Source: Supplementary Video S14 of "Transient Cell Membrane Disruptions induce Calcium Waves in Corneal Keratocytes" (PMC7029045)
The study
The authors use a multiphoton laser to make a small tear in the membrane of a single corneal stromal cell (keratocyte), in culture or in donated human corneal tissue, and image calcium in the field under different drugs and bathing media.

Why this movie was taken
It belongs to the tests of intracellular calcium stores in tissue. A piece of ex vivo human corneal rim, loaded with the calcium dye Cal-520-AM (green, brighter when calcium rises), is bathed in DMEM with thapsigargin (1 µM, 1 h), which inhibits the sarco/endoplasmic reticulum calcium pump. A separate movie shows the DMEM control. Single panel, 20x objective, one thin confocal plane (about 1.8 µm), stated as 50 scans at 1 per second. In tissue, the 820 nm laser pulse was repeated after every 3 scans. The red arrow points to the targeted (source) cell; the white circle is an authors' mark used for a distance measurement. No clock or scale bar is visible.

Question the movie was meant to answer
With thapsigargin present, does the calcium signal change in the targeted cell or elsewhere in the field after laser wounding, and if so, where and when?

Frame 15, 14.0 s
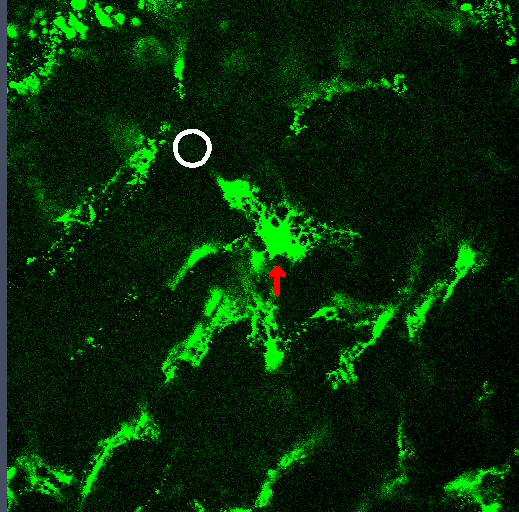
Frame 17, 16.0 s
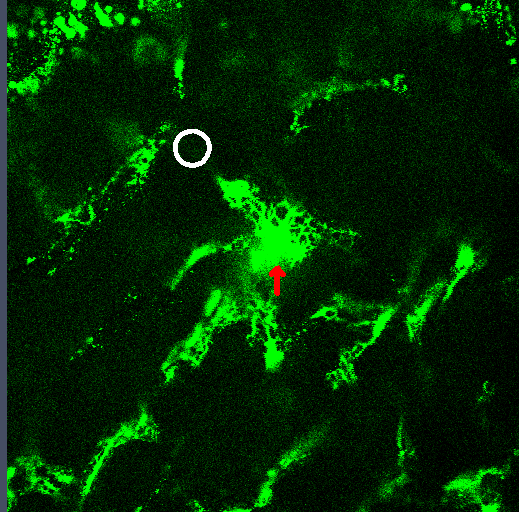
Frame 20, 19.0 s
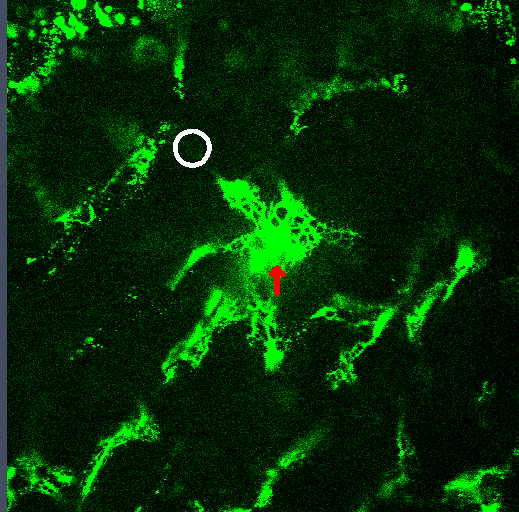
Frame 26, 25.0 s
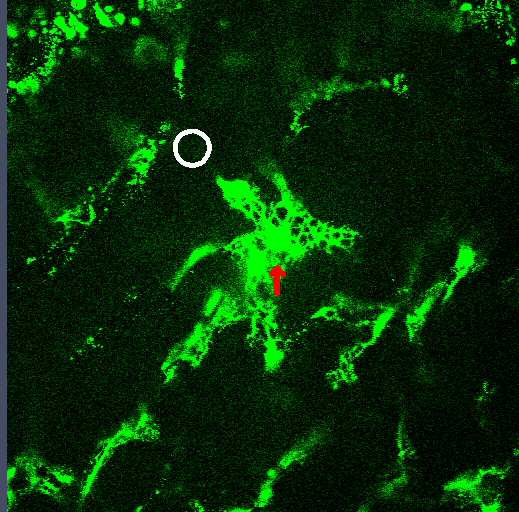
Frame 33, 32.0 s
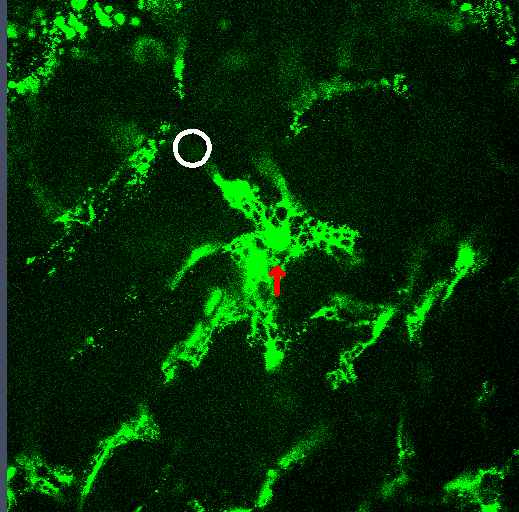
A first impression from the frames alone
An expanding extracellular haze peaks later with distance, as if dye leaked from the tear. Seen: a faint glow first appears at 16 s, is strongest near the body at about 19 s, peaks later farther away, and then fades. Inference: leaked Cal-520 would become bright in calcium-rich DMEM and diffuse between the lamellae, whereas optical glow should rise everywhere at once. If so, the movie contains an unplanned tracer of what a wounded keratocyte releases. ATP or other small molecules escaping by the same hole should reach the neighbours along a similar path. The neighbours stay steady although the haze passes over some of them, which suggests that they were exposed to cell contents without a visible response. A fainter haze is reported for the DMEM control.

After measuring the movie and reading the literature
Wounded corneal cell likely leaks spreading dye
When a laser tears a cell in human corneal tissue, a faint glow spreads outward and arrives later and weaker with distance, most likely because dye leaks out and diffuses, although the identity of the glowing substance was not tested.

Limits first: no inert second dye, z-stack, unwounded tissue, ATP sensor or original time stamps exist here. The spread is seen; its substance and route are inferred.

In S14 a glow appears between cells at frame 17, with the large jump of the wounded keratocyte. Rings that avoid cells show later, weaker arrival: onset moves from frame 17 to 28-31, peaks from frame 21 to 36 or later, amplitude from 27 to below 1 grey level. The outermost signal is faint. Glow from the bright source alone would not be delayed. The cloud is nearly round, without a clear lamellar path.

It occurs in 5 of 5 tissue movies measured: thapsigargin, DMEM, K-SFM with and without calcium, and 18α-GA. The outward delay is ordered in 4 and has exceptions in S12. Its presence in nominally calcium-free medium contradicts the need for calcium-rich DMEM. Source dimming fits dye loss in 3 of 5 movies, but is absent in S14 and S13. The source also brightens from frame 11 without haze. I rate leaked, diffusing dye at about 80%; out-of-focus cells are the main rival.

Change is concentrated at every third frame. In S14 near rings fall and far rings rise across those gaps and are nearly flat between them, which suggests unrecorded time at each laser pulse. The signed test covers one movie; the outermost rings lack the steps, S12 shows them barely, and S11 also changes within triplets. Methods give the pulse schedule but no duration. Models prefer hidden time, but do not fix the gap or the diffusion coefficient (58-320 µm²/s over the models compared).

The neighbour claim is weaker than written. 0 of 17 measured objects rose 50%, and 0 of 4 with clear haze rose above it. But six or seven of 17 rose at least 3 levels above local haze, one at 143 µm, and 9-31% of pixels in the nearby ones were saturated. The circled objects rose before haze in 2 of 5 movies and after it in 3 of 5. So 'exposed without responding' is possible for four objects and not established.

Fig 5, the figure of this experiment, shows stills and a distance bar only; the text read does not mention haze. Dye escape from a wound is known, for example in Dictyostelium. What remains new, within a limited search, is a measurable cloud round a wounded cell in human stroma: a new case of a known kind.

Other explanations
1. Optical glow or PSF tails of the source: should rise and fall together. Against: onset delays up to 14 frames and peak delays up to about 25. May add to the inner rings. 4%.
2. Out-of-focus cells above or below in a calcium wave: would give late arrival; against, the smooth round spread in S14. Not excluded without z data. 9%.
3. Fluorescent products made by the laser: against, earlier pulses gave no haze. A threshold effect of repeated pulses is not excluded. 4%.
4. Drift, focus or slow background change: drift was not measured by registration. S13 shows paired red/blue cell edges, so it does drift. Cannot by itself give a round wave from the source; may affect the faint outer rings. 3%.
5. For the steps: pulse-locked release or pulse bleaching on an even clock, about 30%. Added release cannot lower near rings, and bleaching 33-46 µm from a 9 µm target is unexpected, but neither laser scatter nor the time stamps were tested.

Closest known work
Nearest opened: PMC4197445 (passages): preloaded dye leaks from cut Dictyostelium for 3.5±1.2 s (n=12), measured as loss from the cell. Same: dye escape through a wound. Left as new: the visible cloud outside a wounded cell in human stroma, with a distance-time profile.
PMC7029045 (source, opened): same movies, haze not reported.
PMC11023258 (passages): same group and method in corneal epithelium; no dye leak found in those passages.
PMC7895973 (passages): laser wound closure 5-7 s from calcium signals; no extracellular cloud found in those passages.
PMC3391900 (passages): riboflavin diffusion in porcine stroma.
PMC5640625, PMC5769656: search results only, not opened; diffusing ATP or purinergic signalling to neighbours.

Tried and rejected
Instantaneous 3D and 2D sources and a decaying 2D source fitted worse (chi2 2.8-7.2). Lamellar direction: no convincing anisotropy in S14. Calcium-rich medium as a requirement: not supported by S11. Haze alone as the cause of the S14 circle signal: rejected, about +64 against at most +4 at equal radius. Haze as trigger of the circled objects: mixed. The object rises before appreciable haze in 2 of 5 movies (S12 from frame 11, S13 by frames 17-20) and after it in 3 of 5 (S14, S11, S28), so neither accepted nor excluded.

